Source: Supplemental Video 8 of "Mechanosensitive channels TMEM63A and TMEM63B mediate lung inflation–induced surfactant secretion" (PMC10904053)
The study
The authors examine how alveolar type 2 (AT2) cells, which make and secrete surfactant, respond to mechanical stretch, using ventilated ex vivo mouse lungs, primary cells and patch clamp, and ask which ion channels are involved.

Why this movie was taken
It tests the response of cells to stretch itself when extracellular ATP is removed. Primary AT2 cells (probably mouse; the text does not say for this movie) sit on a fibronectin-coated elastic silicone membrane, loaded with Fluo-4 AM (green, brighter when calcium rises). Apyrase, an enzyme that breaks down ATP, is in the bath. A glass micropipette pierced into the membrane near a cell is moved 20 µm sideways and back, so cells may shift or lose focus. The text describes repetitive and constant stretch for Videos 8 and 9; which one this is is not stated. Exposure 100 ms without intervals; label says 20x speed. Single panel, no clock or scale bar.

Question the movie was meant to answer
With apyrase present, does Fluo-4 fluorescence in AT2 cells change when the membrane is stretched, and if so when and in which cells?

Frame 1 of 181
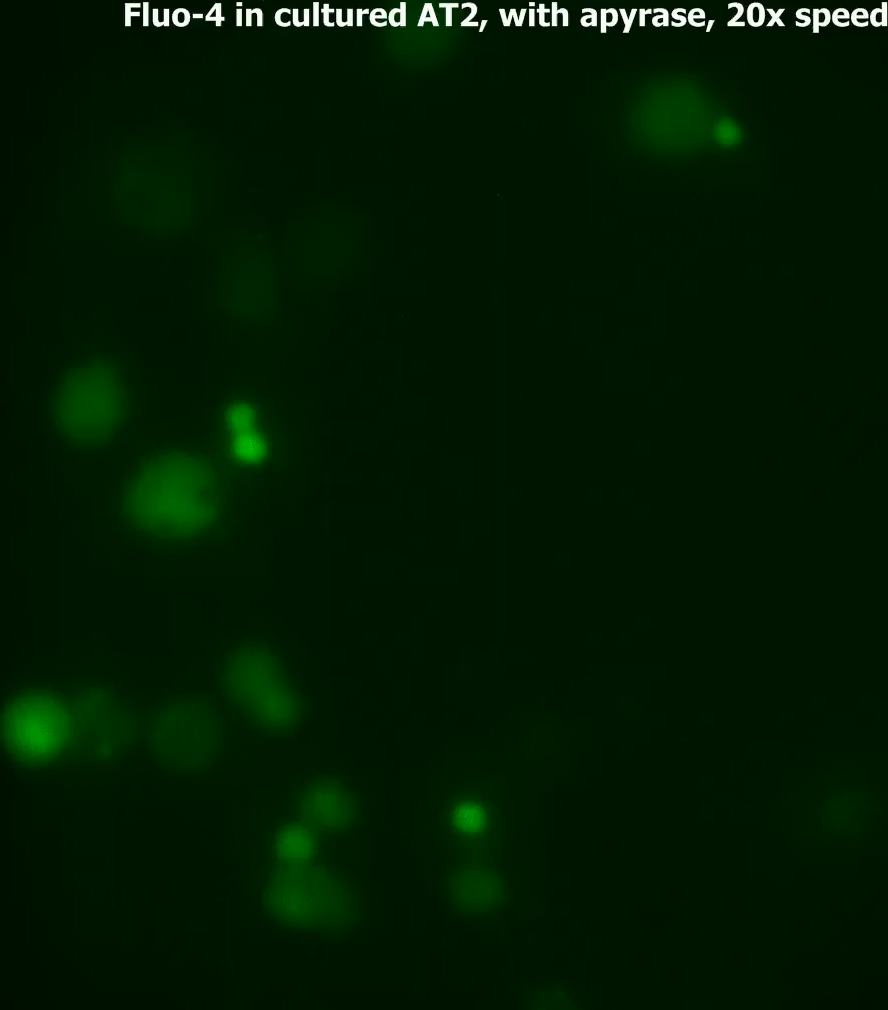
These alveolar type 2 cells are at or near resting calcium, with little apparent contact between many of them, on an elastic sheet that can pass strain to them through fibronectin and their integrins. In the lung, AT2 cells store surfactant in lamellar bodies, and a rise in cytosolic calcium promotes fusion of those bodies with the apical membrane, so a deep breath can trigger secretion. Work on other AT2 preparations and epithelia suggests two routes from stretch to calcium: direct entry through mechanically gated channels, or release of ATP that acts on P2Y receptors, frees calcium from the ER through IP3 and recruits neighbours. Apyrase should cut the second route, so a rise that follows stretch here would favour a cell's own mechanosensing, although ATP acting very close to its release site may escape the enzyme.

Most of the larger, rounded cells hold a dim, diffuse Fluo-4 signal, some barely above background, which fits a low baseline. One cell at the edge of the group and several much smaller round bodies are brighter. Fluo-4 is not ratiometric, so these could reflect more dye, greater thickness or higher calcium; the small bodies are probably shrunken cells, fragments or another cell type. Each cell must therefore be judged against its own starting level.

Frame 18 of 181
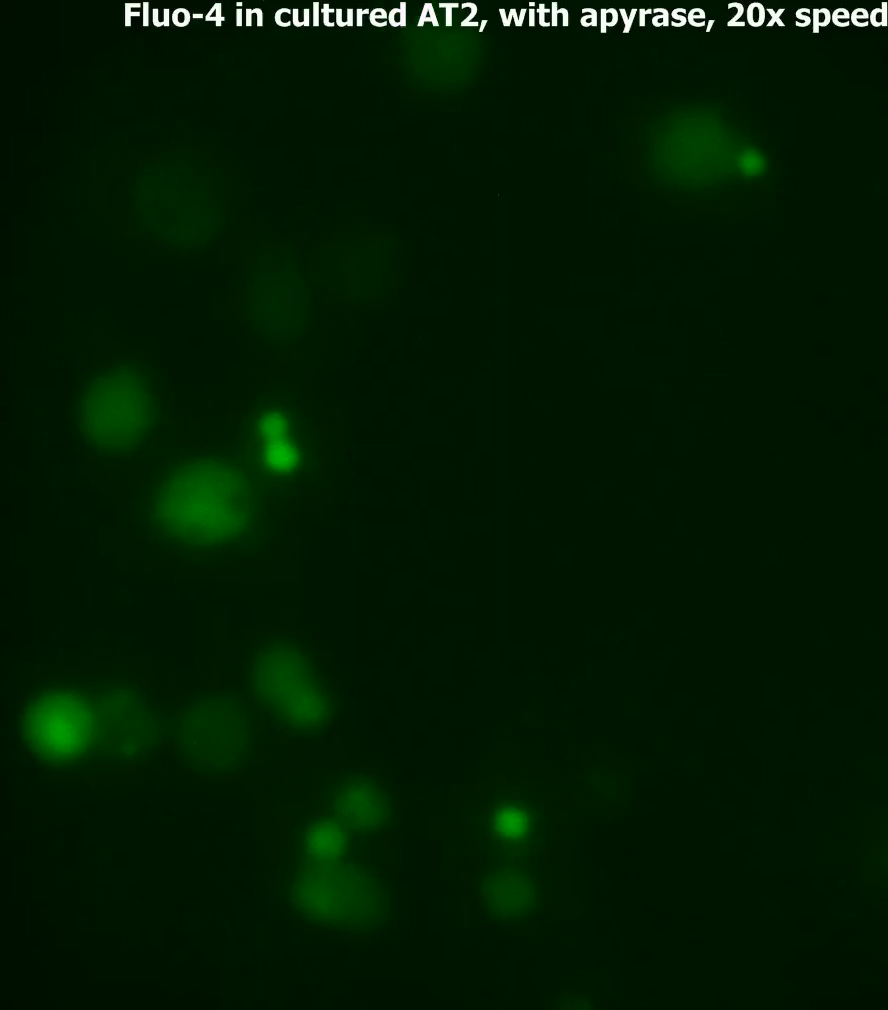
The elastic sheet has just been stretched, and the AT2 cells carried on it have not yet raised their calcium. The cells stay put through frame 14 and have all moved by frame 18, but by different amounts and in different directions. A faint cell near the empty side of the group travels farthest, while cells at the far edge move less. Uneven travel means the spacing between anchorage points has changed, so the membrane is strained rather than simply shifted, probably most strongly near the pipette.

Each cell keeps roughly its own starting Fluo-4 level, including the bright edge cell; slight dimming in a few is within what a small focus change could cause. Mechanically gated channels in other cells open within milliseconds, but their calcium entry may be too small or local to show. The load may also not yet have reached a responsive cell's membrane, or calcium may need time to build through store release. With the stretch this recent, the lack of a rise does not rule out a response.

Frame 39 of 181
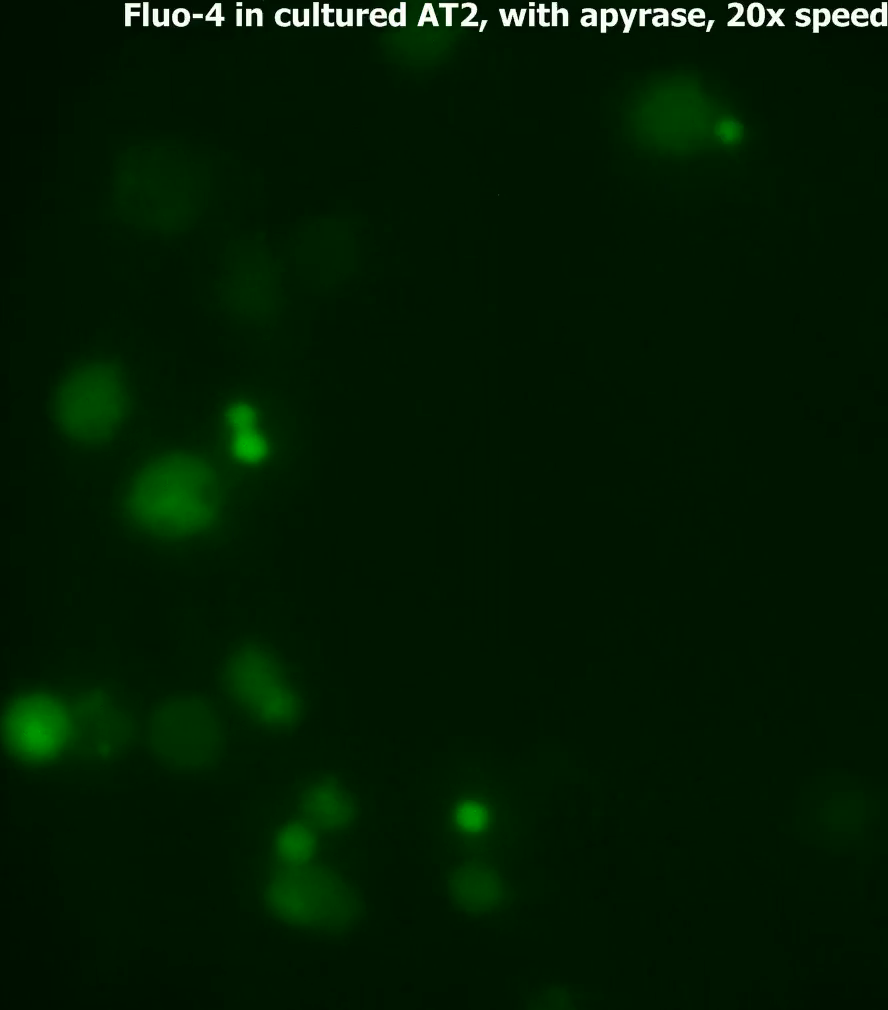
The AT2 cells are now being strained repeatedly and still show no calcium rise that outlasts the motion, so frame 18 caught one phase of a cycle rather than a single stretch. The bright edge cell and the small bright body on the opposite side of the group move apart by about 9% and come back together, twice by frame 39, so the sheet between them really lengthens and shortens, and these cells are not just carried along.

Each larger cell holds about the Fluo-4 level it had at frame 18, with no wave passing between neighbours. Within a cycle some cells read up to about 5% brighter under strain and others about as much dimmer, reversing with each release, which fits position and focus better than calcium. On the empty side, two faint bodies take turns: one leaves the view as the sheet is pulled, while another, beside the small bright body at rest, travels far and sharpens. Its brightening is therefore probably focus. Repeated loading makes it less likely that the stretch has simply been too brief. Either these cells need extracellular ATP to turn strain into a visible calcium signal, or their rounded bodies receive too little of the sheet's strain to open mechanosensitive channels. A delayed response is still possible.

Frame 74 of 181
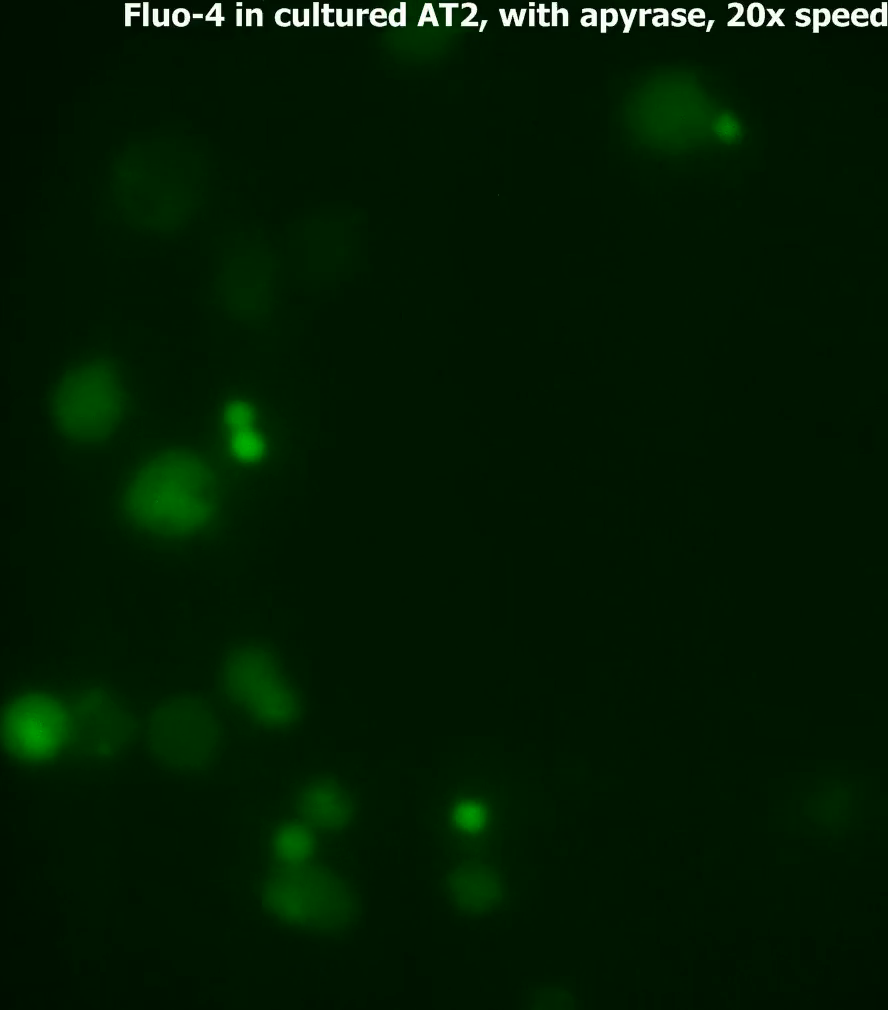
The AT2 cells still hold their resting calcium after three more cycles of stretch with apyrase present, so the load has not built up into a delayed response. Each larger cell keeps close to its frame 39 Fluo-4 level, and no neighbour has been recruited. Within a cycle, the sheet is pulled in steps, held, then released in steps over a similar number of frames. It lengthens by almost 9% between the edge cell and the small bright body while the group draws closer together across that axis. No cell flashes at the pull, during the hold or on release; only the two faint bodies on the empty side vary clearly, as one leaves the view and the other comes into focus.

The cells keep their dye and return with the sheet, so they appear intact and attached. This weakens the idea of a slow response and fits a need for extracellular ATP, but rounded cells may feel little of the strain, and small calcium entry just under the membrane could be lost in whole-cell fluorescence.

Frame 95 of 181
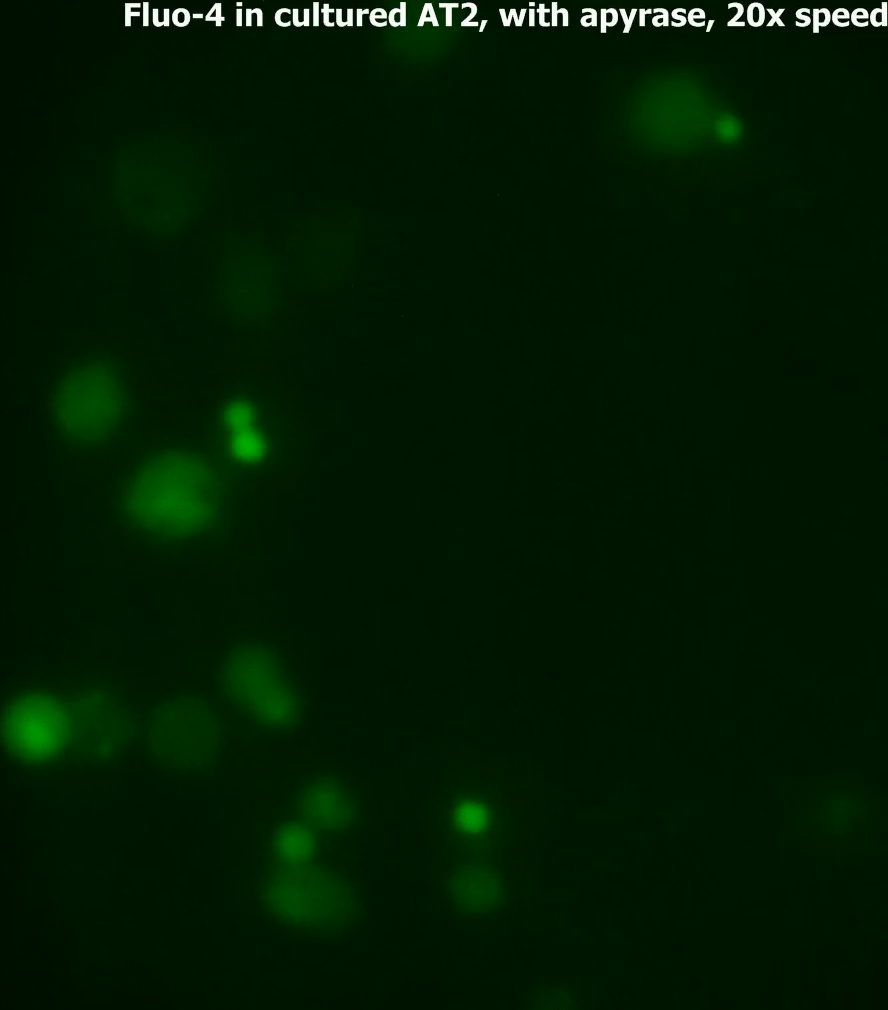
The AT2 cells finish two more cycles of stretch and release at the same resting calcium. The larger cells, the bright edge cell and the small round bodies all keep close to their frame 74 Fluo-4 levels, both while the sheet is lengthened by about 8-9% and after it relaxes.

Some mechanically gated channels, such as Piezo1, inactivate under sustained or repeated force. That alone would not explain the silence here, because no clear rise was seen after the first stretch either. The cells return almost exactly to their starting places, so their attachments have not slipped, although this does not show how much tension reaches the plasma membrane. Loss of ATP signalling to apyrase remains a likely explanation, but a matched stretch without the enzyme is needed to show that these cells can respond.

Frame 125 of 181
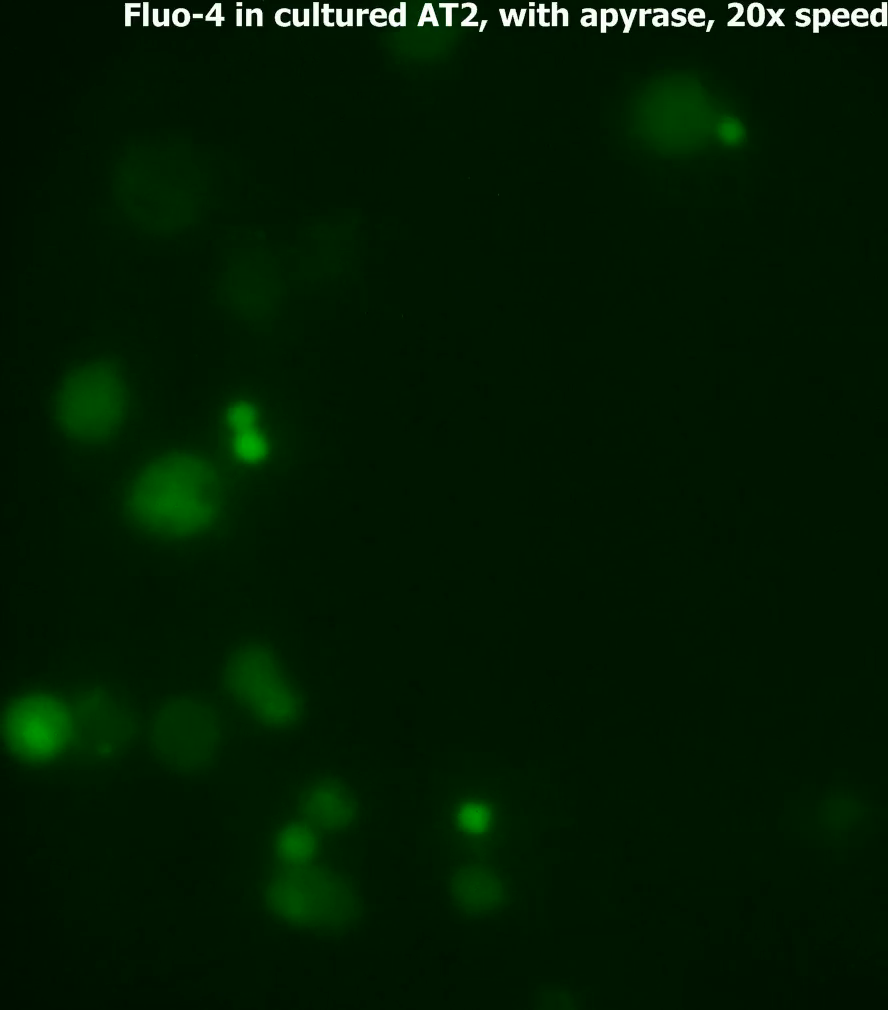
The AT2 cells have gone through several more cycles of stretch and are still at resting calcium. With the sheet relaxed, no larger cell is brighter in Fluo-4 than at frame 95, and a few are perhaps slightly dimmer, as mild bleaching would cause. The latest cycle again lengthens the sheet by about 8% between the edge cell and the small bright body, partly in steps. No cell flashes at partial or full strain or on release.

The steady baseline also argues against plasma membrane tearing, which would let calcium flood in and then dye leak out. Apyrase breaks down ADP as well as ATP, so it should starve several P2Y receptors at once. The AMP it leaves can become adenosine if the cells carry the right ectoenzyme, and in AT2 cells adenosine can raise cAMP and promote surfactant secretion. Silence in Fluo-4 therefore does not show that all stretch signalling has stopped.

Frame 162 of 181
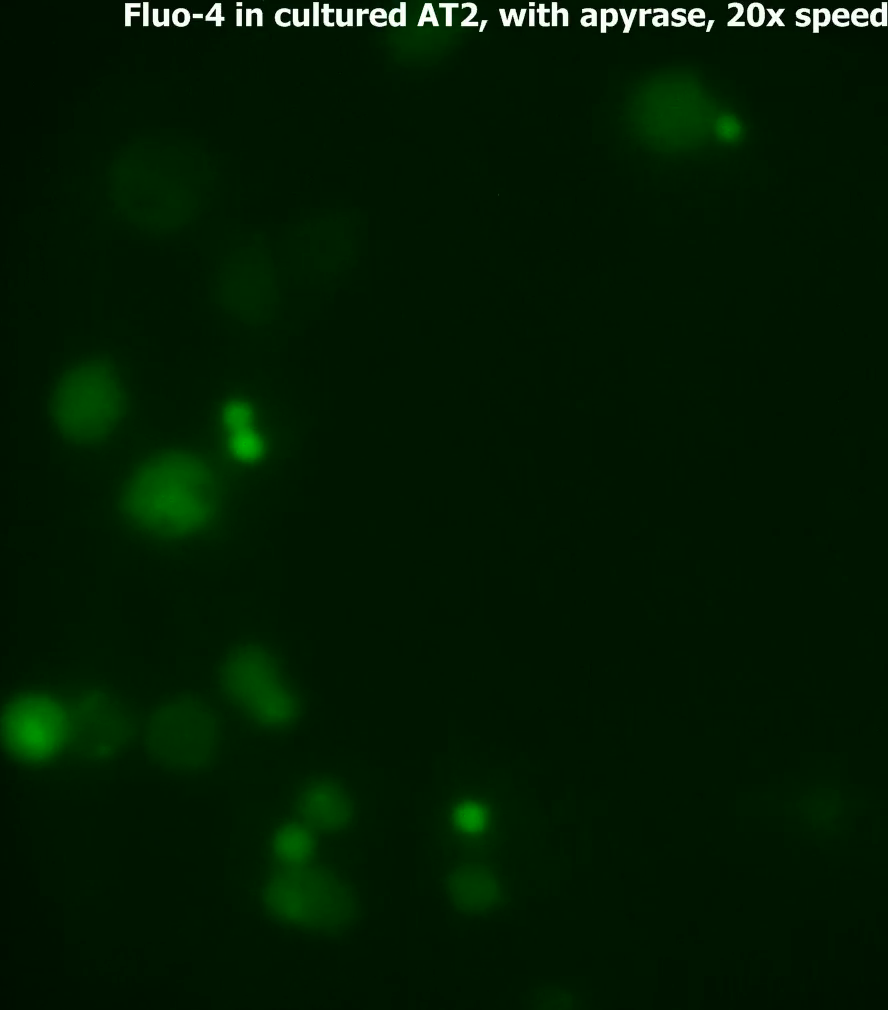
The AT2 cells have gone through three more cycles of stretch with apyrase still present, and none has raised its calcium. Back at low strain, the larger cells, the bright edge cell and the small bodies hold about their frame 125 Fluo-4 levels, and none flashes during the pull, hold or release of the latest cycle.

The sheet again lengthens by about 8% along one axis while distant cells draw together by about 9% across it. The balance differs from place to place: the sheet around the small bright body, nearest the pull, gains roughly 10% in area, while the sheet between the upper cells of the group loses about 6%. The large cell beside the bright pair becomes about 6% broader along the pull and slightly flatter across it, then rounds up again. Some strain therefore does reach the cell body, which weakens the idea that rounded cells feel none. Cells on the shrinking part may gain little plasma membrane tension, unlike in alveolar inflation, which expands the epithelium in both directions, but those on the expanding part stay silent too. Silence therefore fits lost ATP signalling, but could also reflect weak opening of tension-gated channels.

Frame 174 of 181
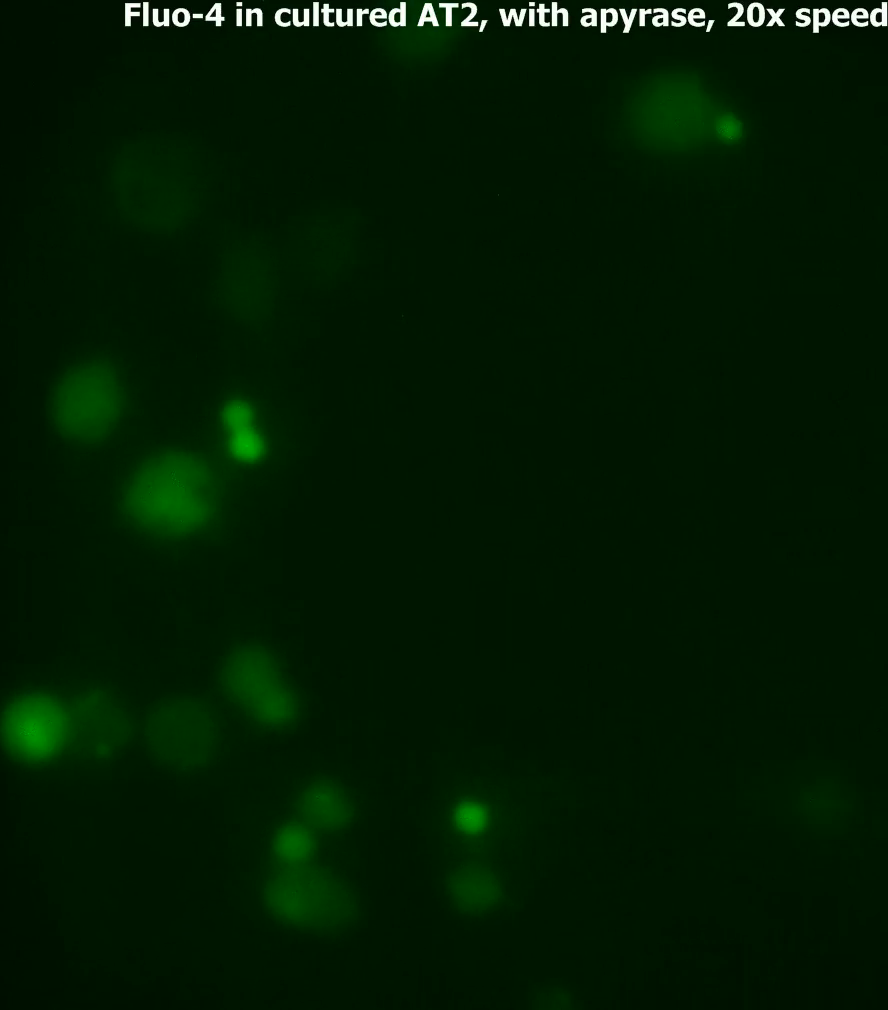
The AT2 cells go through one more full stretch cycle with their calcium still at rest. Between the edge cell and the small bright body, the sheet lengthens by about 8%, is held, and returns almost exactly to its starting length. Fluo-4 stays near its frame 162 level in every cell through pull, hold and release.

The large cell beside the bright pair again broadens along the pull, stays broad during the hold and rounds up on release, which strengthens the idea that strain reaches its body. Its cortex and adhesions probably deform elastically with the sheet. The darker patches inside it persist and may be dye-excluding organelles such as lamellar bodies, though Fluo-4 cannot identify them.

At 20x speed some recorded frames may have been dropped, so very brief signals could be missed, but a calcium rise lasting several seconds should show. So far, strain without lasting extracellular ATP produces no visible calcium rise. The study's companion movie without apyrase, which shows other cells, supports ATP as the missing link: at least three cells there are quiet before the sheet moves and then flash repeatedly, while neighbours do not. It is not an exact match, so lower strain or health in these cells could still contribute.

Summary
AT2 cells use calcium to couple stretch to surfactant secretion. In related preparations, stretch raises calcium through mechanically gated channels, or through released ATP acting on P2Y receptors. Apyrase should weaken the second route; in mixed alveolar cultures it largely blocks the spread of calcium signals from AT1-like to AT2-like cells (PMC3652760).

These cells sat at steady Fluo-4 levels through frame 17. The first pull came at frame 18, and 14 stretch and release cycles followed until frame 174, with holds of uneven length; the sheet then stayed at rest to the end. This is therefore the repetitive protocol. The sheet lengthened by about 8-9% along one axis and narrowed across it, gaining area near the pull and losing it elsewhere. One large cell broadened by about 6% and rounded up with it. Cells returned to their places, so they stayed attached.

No cell showed a calcium rise at the first pull, during holds, on release or later, and no wave passed between neighbours. A bright pair of small bodies crossed the kymograph line at nearly the same brightness every cycle, which shows motion, not calcium pulses. Some cells dimmed gradually by up to about 9% and others hardly at all, probably from bleaching, focus or dye loss. Real time is uncertain, so I give frames only.

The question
No: with apyrase present, Fluo-4 did not visibly rise in any clearly imaged cell through frame 181. The movie answers this clearly for sustained, whole-cell rises, since a 10% rise lasting six frames would have stood out, but only partly for brief or local ones. Frames 1-17 give the baseline, and frames 18, 39, 74, 95, 125, 162, 174 and 181 keep it during stretch or after release. Within cycles, brightness shifts of about 5% or less go up in some cells and down in others and reverse with the motion. The apparent changes on the empty side come from two faint bodies, one leaving the view and the other moving into focus as the sheet is pulled.

The movie alone does not show why calcium stayed flat. The companion movie without apyrase does show that AT2 cells in this assay can respond: at least three cells flash repeatedly once the sheet moves, the largest by about 60% relative to cells that do not flash, and they were quiet before. Lost ATP signalling is therefore the likeliest cause. But the cells, strain and playback speed differ, so weak membrane tension or unresponsive cells remain possible. Stretching the same cells before and after apyrase, then adding ionomycin, would separate these.

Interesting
1. The large cell beside the bright pair reshapes reversibly without a calcium rise (measured through all cycles, clear in frames 162-174), and cells on the part of the sheet that gains area are silent too. Strain reaches at least one cell body, yet is not enough to raise calcium visibly without ATP; the cortex may deform elastically without much membrane tension. Confidence is high for the reshaping, low for the cause. Test: membrane-tension imaging, comparing one-axis with two-axis stretch, and a Piezo1 agonist.

2. A dim cell beside the bright edge cell keeps a small bright spot (frames 1, 39, 95, 125, 174), while the large cell has darker patches. Some dye may be trapped in an organelle in one cell and kept out of lamellar bodies in the other. Confidence is low. Test: co-label lamellar bodies with LysoTracker or an ABCA3 reporter, and use a dye that stays in the cytosol.

3. Cells differ greatly in resting Fluo-4 and keep broadly the same ranking throughout. This could mean different dye loading, thickness, calcium or cell type. Confidence is high for the difference, low for its cause. Test: ratiometric Fura-2, then staining for pro-SP-C and viability.

